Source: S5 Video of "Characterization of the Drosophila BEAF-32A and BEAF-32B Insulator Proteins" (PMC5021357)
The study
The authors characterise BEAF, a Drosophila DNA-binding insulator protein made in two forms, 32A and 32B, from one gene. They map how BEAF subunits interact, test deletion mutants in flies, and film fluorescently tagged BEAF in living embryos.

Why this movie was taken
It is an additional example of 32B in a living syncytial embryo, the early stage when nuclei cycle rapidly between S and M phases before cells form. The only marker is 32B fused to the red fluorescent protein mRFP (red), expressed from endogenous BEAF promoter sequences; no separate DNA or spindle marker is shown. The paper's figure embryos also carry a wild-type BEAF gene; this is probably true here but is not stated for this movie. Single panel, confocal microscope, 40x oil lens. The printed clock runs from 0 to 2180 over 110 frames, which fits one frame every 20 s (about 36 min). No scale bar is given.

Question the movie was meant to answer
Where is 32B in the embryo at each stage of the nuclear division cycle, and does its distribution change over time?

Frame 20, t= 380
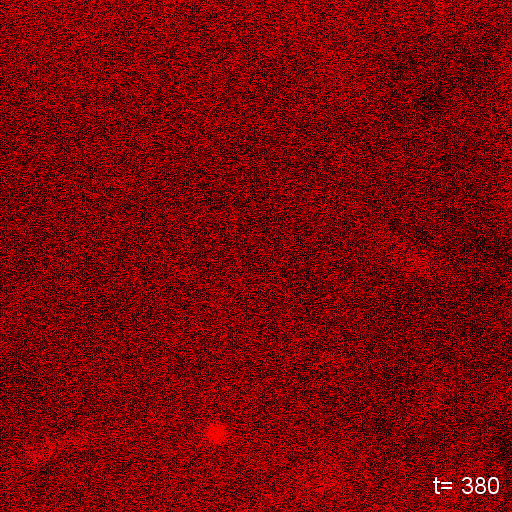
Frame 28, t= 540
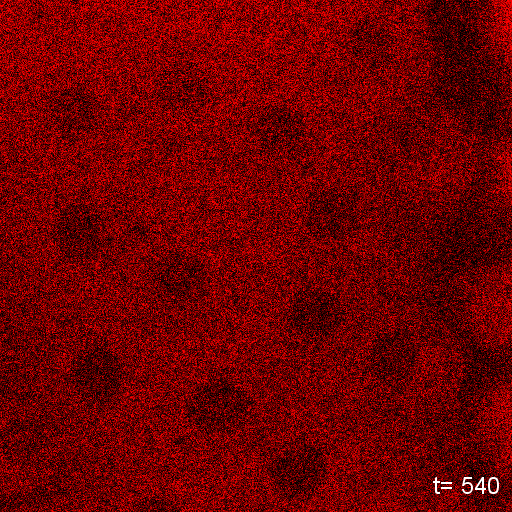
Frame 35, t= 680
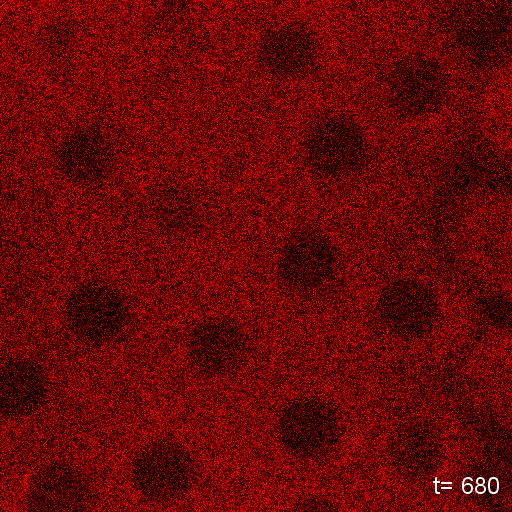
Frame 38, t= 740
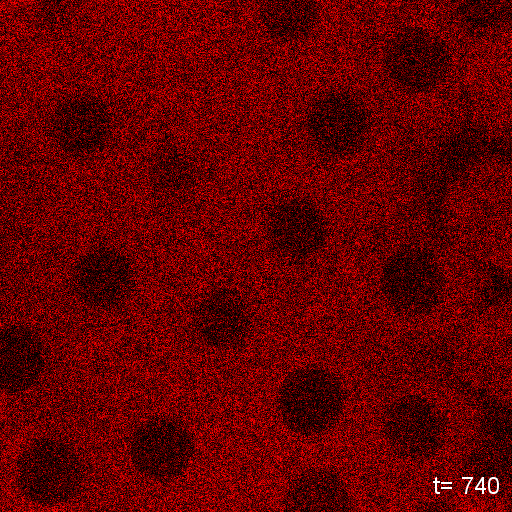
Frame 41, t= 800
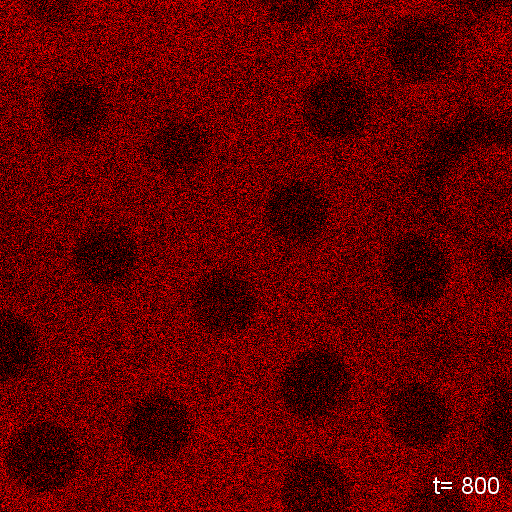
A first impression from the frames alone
A DNA-binding insulator protein concentrates through the whole spindle region, with no resolvable chromosome plate. Frames: 32B goes past equalisation. It reaches about 1.2 times cytoplasm in the first mitosis and about 1.4 times in the second, filling tapered zones that lengthen and then empty. No metaphase plate or pair of separating masses stands out. Knowledge: an opened envelope only equalises a freely mobile protein, and fly spindle regions lie within an endoplasmic reticulum-rich envelope that can concentrate soluble proteins. Inference: 32B is confined or weakly bound in the spindle region. It could be a passenger of the spindle compartment or a functional spindle-matrix component that positions insulator protein for the next nucleus.

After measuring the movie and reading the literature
Insulator protein fills the fly embryo's dividing spindle
In all 14 dividing nuclei measured, the tagged DNA-binding protein BEAF-32B filled the spindle area to about 1.3 to 1.5 times the surrounding level, as its authors already reported, but a tagged histone in their own control movie also spreads along the spindle direction, so the build-up may not be special to BEAF.

Tests that would decide the cause are missing: mRFP alone, DNA-binding-dead 32B, a microtubule marker or microtubule removal. None was filmed, so mechanism stays untested.

BEAF-32B is a DNA-binding protein, yet in this syncytial embryo it is kept out of interphase nuclei (about half the cytoplasmic signal), enters as the envelope opens, and overshoots. All 14 measurable nuclei overshoot: 1.30-1.35 times cytoplasm in the first mitosis (n=4) and 1.29-1.51 in the second (n=10). The signal then returns to 1.0. Averaged frames show the tapered spindle region filling, elongating and emptying. Ratios are approximate because the zero level is unknown and some pixels clip.

'No plate' is too strong. Nine aligned second-mitosis spindles have a weak central excess at metaphase, in 8, 8 and 9 of 9. The later central trough is only a trend (p 0.10 and 0.50), and spindle thickness could mimic both.

For 32B the enrichment repeats in the only other syncytial 32B movie, S3; 32A does the same in S3, S4 and S6. The older embryo in S7 looks mostly diffuse.

The paper proposes association with the spindle, perhaps through Chromator. Its own histone control weakens the inference of specificity. In S2, which has no EGFP, H2Av-mRFP is higher off the plate face than off the plate ends at 12 of 12 plates (38 vs 27). Later chromatin masses of similar size and brightness lack this haze (27-28 vs 36-37 at 10-14 px), so it is not glare. It fades with distance, so filling of the whole spindle is not shown, and tilted or lagging chromatin is not excluded. A similar haze in S6 is withdrawn, because EGFP bleed-through could account for all of it. I infer, without proof, that weak retention in a general spindle compartment explains most of the 32B signal. Against simple trapping, PMC6261614 reports no barrier to large dextrans and no enrichment of Greatwall. Nothing supports positioning of 32B for the next nucleus; daughters re-form dark.

The observation and spindle-matrix idea are in the source paper: abstract, text, Fig 5D-E and S3 Fig, with this movie cited. Nub, CP190, and Cyclin B, Ran and tubulin are related printed cases. Left as new: the ratios and a histone comparison from one embryo. Interest is low.

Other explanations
1. Specific spindle-matrix association through Chromator (the authors' suggestion), about 28%. For: reported physical interaction cited in the paper; Chromator matrix occupies this region. Against: no marker or perturbation; histone haze in 12/12 plates. Untested.

2. Mainly chromosomal signal blurred by noise, about 6%. For: central excess in 8-9 of 9 spindles. Against: in S6 the H2Av plate is narrow while 32A stays raised across the spindle; this is 32A, and 32B with DNA was never filmed.

3. Artefact (scaling, organelle exclusion or focus), about 6%. For: clipping; organelle-rich surroundings may lower the outside level. Against: 14/14 nuclei overshoot and the time course reverses twice.

4. Functional positioning of 32B for the next nucleus: no support. Daughter nuclei re-form dark; function untested.

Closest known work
Nearest: PMC5021357 (opened; the source itself): same movie, observation and spindle-matrix proposal. What is left is only the ratios, the weak average central excess, and the histone haze comparison.
PMC13035276 (opened, passages): DNA-binding factor Nub is enriched in the syncytial spindle, without needing sequence-specific DNA binding and needing microtubules; different protein, functionally tested.
PMC6261614 (opened, passages): Cyclin B, Ran and free tubulin enriched with the Chromator matrix, Greatwall not; not BEAF.
PMC4674064 (opened, passages): insulator partner CP190 moves to spindle and centrosomes; 32B here shows no comparable centrosome pattern by eye.
PMC4114980 (search abstract only): Chromator binds tubulin and forms the matrix.

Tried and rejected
- WITHDRAWN: S6 H2Av-mRFP haze (about 55 inside vs 38 outside the 32A outline, 6/6, 7/7, 7/7, 8/8). In interphase cytoplasm red rises with green at slope 0.33-0.39; about 40 green units would then give about 15 red units, which is the whole S6 effect. EGFP bleed-through (or shared cytoplasm structure) can explain it, so it is not evidence. S2 has no EGFP.
- S2 haze as glare: rejected with matched later chromatin.
- Display or bleaching artefact as whole cause: rejected.
- S3 green ratios are selection-biased (1.33-1.41 even in interphase). Red in that mask is usable but biased: 1.14 to 1.38 (printed times there are wrong, the burned-in clock is right).
- Against a plate that separates: frames 76-79 are not significant.
- The bright dot at frames 19-20 was not pursued.

